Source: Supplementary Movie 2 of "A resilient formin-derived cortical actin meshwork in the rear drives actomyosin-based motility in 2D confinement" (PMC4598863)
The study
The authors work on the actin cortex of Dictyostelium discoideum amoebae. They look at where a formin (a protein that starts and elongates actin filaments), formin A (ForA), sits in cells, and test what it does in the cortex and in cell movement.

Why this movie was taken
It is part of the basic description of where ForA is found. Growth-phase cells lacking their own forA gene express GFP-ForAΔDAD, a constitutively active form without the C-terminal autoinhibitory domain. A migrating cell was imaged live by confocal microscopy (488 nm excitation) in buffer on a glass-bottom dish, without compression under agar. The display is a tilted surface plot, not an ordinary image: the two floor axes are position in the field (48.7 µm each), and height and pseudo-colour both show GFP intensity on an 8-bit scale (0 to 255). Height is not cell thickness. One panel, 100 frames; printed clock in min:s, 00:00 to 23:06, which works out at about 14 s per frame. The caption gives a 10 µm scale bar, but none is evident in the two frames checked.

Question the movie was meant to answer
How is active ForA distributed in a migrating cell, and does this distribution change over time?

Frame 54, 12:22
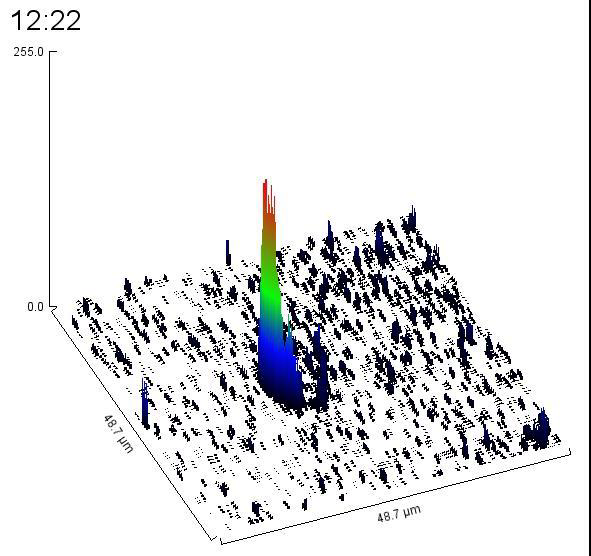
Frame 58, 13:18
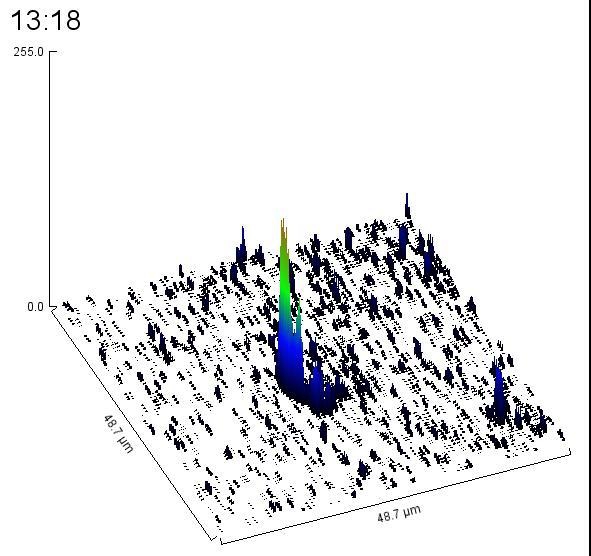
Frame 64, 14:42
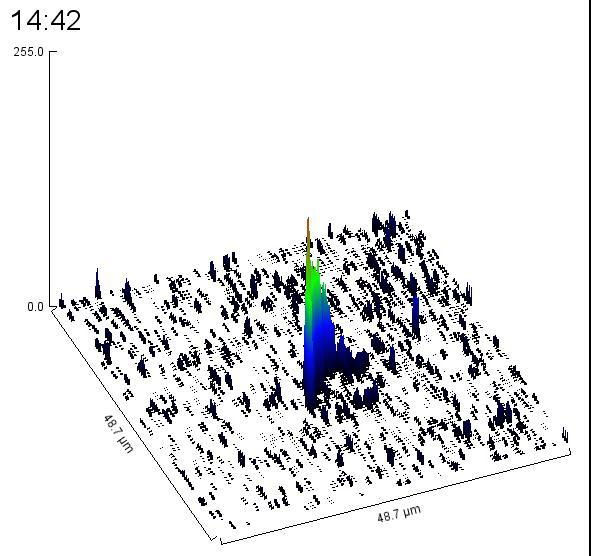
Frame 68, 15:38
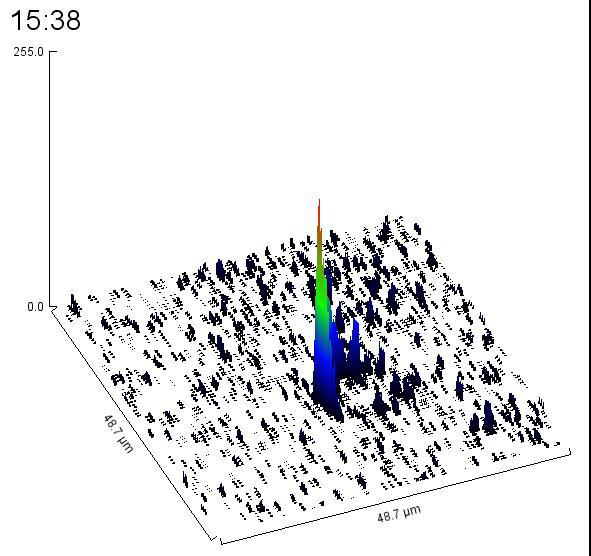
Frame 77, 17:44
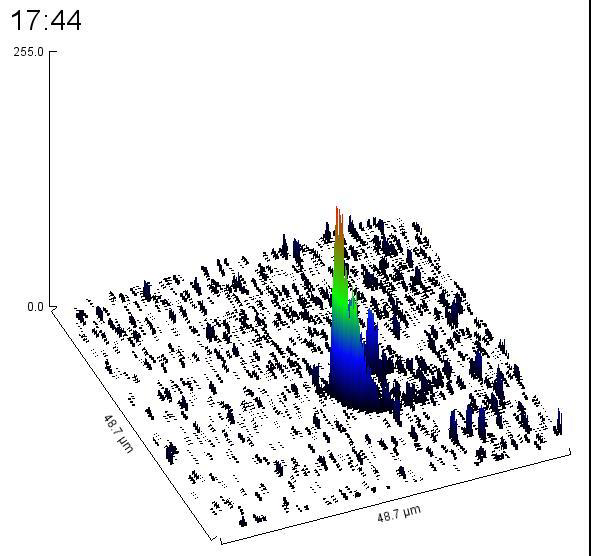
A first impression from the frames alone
Active ForA seems to swap repeatedly between the two flanks while the rear cluster stays put. Seen: the near flank carries a wall at 12:22-13:18. The far flank takes over at 14:28-16:20, and the near flank regains a sloping wall at 17:02-18:40, with both flanks lined by 18:40. The far flank dominates again at 19:50-21:00 while the near tail disappears, and the near flank returns from 21:42 to the end as the far maxima shrink. The notes treat each swap alone and mostly as a failed sign of a turn. Taken together they look like a left-right alternation with roughly 4 min per full cycle. Known from other work: Dictyostelium cells crawling without cues tend to extend pseudopods alternately left and right. Inference: ForA may settle on whichever flank is not protruding, so the rear would record the zigzag of a front that is too dim to see here. Only about two cycles are visible, and tilt hides part of each flank.

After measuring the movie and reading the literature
Rear formin leans side to side, without proven rhythm
In one crawling amoeba the crescent of active formin A at the back leans towards one side and then the other for a few minutes at a time, but two rounds in one cell show no rhythm beyond chance, the cause is untested, and the leans are about ten times too slow to mirror the cell's known left-right steps.

Active ForA sits as a crescent on the trailing cortex. The question was whether, in the last half of Movie 2, it swaps regularly between the two flanks and so records the zigzag of an unseen front.

Two limits come first. Movie 2 shows only ForA, so its relation to protrusion cannot be tested there. And turning, which I first favoured as the cause, lacks independent support: the Movie 2 correlation (r about -0.4) used a heading taken from the ForA signal, and with body-tracked heading the sign was opposite in 2 of 2 other movies (+0.26, +0.42).

Because height and colour both encode intensity, I turned each surface plot back into a flat map and measured ForA by angle around the cell. In one cell, over about two rounds, the balance of the flanks goes near, far, near, far, near in the first reader's windows, in 12 of 12 axis and window choices. It is a lean and seldom a swap: the index changes sign at every step in 3 of 12, and the flanks are never clearly opposed (r -0.18 to +0.39). With a travel-following axis the far epochs mostly vanish. The best period, 4.6-4.9 min, is no stronger than red noise gives (p 0.14-0.16), though two cycles make this a weak test.

Tilt was the obvious artefact. Re-rendering Movie 3 images in the same view preserved the index (r 0.92) but halved the far flank, so timing is usable and absolute balance is not.

Step-by-step recording of the zigzag is unlikely. Pseudopods start about every 15 s, a cycle near 30 s, roughly ten times faster than these leans. Cells lacking ForA, ForE and ForH still alternate (75%) but lose polarity.

Neither Movie 3 nor Movie 4 shows a significant alternation (0 of 2), and Movie 3 is short. The known exclusion of ForA from protruding edge is visible point by point in both (r -0.43, -0.40), but on the flanks in a body-axis frame it is significant in 1 of 2 cells (Movie 4 -0.64; Movie 3 -0.34, p 0.20), and a travel-direction frame reverses the front-side sign (+0.17, +0.45). Movie 3 flanks do see-saw (-0.36); Movie 4 flanks do not (+0.25).

The source paper reports ForA leaving protruding cortex and moving in turns, but not this leaning. What is left as new is small: irregular side-to-side leaning of the crescent in one cell, cause untested. A slow rhythm of the rear is not excluded (about 5%); it would need ordinary images of many cells with a front marker.

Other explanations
1) Rear records the pseudopod zigzag, step by step (first reader). Probability about 0.04. Against: pseudopods start every 15.3 s on average, so a full alternating cycle is about 30 s, while the candidate cycle is 4.6-4.9 min. Those cells were starved and these are growth-phase, but vegetative cells also alternate (74%). At 14 s per frame the zigzag cannot be resolved here, so fast recording is untested. Cells lacking ForA, ForE and ForH still alternate (75%) and lose polarity (33% of pseudopods at front); this argues that ForA is not needed for zigzag but does not exclude passive recording. For: Movie 4 body-axis r -0.64 and -0.38 fit ForA on the non-protruding flank, though without regular alternation.
2) Slow intrinsic left-right oscillator of the rear. About 0.06. For: bump at 4.6-4.9 min; Movie 3 flanks anticorrelated. Against: p 0.14-0.16, two cycles, no peak in Movie 4.
3) Tilt, occlusion, focus or decoding error produces most of the leans. About 0.15. For: far flank halved, hidden by a tall rear in the phantom, correlation with brightness 0.37. Against: geometry control r 0.92.
4) Gradual turning drives the leans. About 0.15. For: Movie 2 r about -0.4 (partly circular). Against: opposite sign in 2 of 2 movies with an independent body track.

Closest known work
Nearest: PMC4598863 (source, opened). Same protein and cells; ForA leaves protruding edge and moves to the new rear in turns. Left as new: only a description of irregular side-to-side leaning in one cell between turns.
PMC2668753 (opened): alternating pseudopods, mean interval 15.3 s; front events only.
PMC7877599 (opened): right/left memory attributed to SCAR/F-actin, polarity memory to cGMP/myosin; forAEH-null cells keep alternation; myosin leaves about 3 s before a de novo side pseudopod, the same kind of local clearing for another protein.
PMC3305346 (opened): protrusions travel back on roughly alternating sides; retraction sites shift little while protrusions zigzag.
PMC3310873 (opened): zigzag model; vegetative cells with GFP-myosin marking the rear; no rear alternation in the passages I read.
PMC7465517 (opened): formins and RacE build the contractile cortex that inhibits pseudopods.
Searches returned no paper on left-right alternation of a rear formin; open-access titles and abstracts only.

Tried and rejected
Turning as the driver of the leans: dropped, because the Movie 2 heading came from the ForA signal and the body-tracked sign was opposite in 2 of 2 movies. First deprojection with a mis-set colour scale smeared bright pixels; recalibrated. First flank sum from a faint-signal mask was noisy because the front is near background. Extreme phantom followed by the test on real images. One script failed on a missing module. Not run: a positive control for the period test, a colour/compression error test, and any test against an independent front or body outline in Movie 2, which has none.

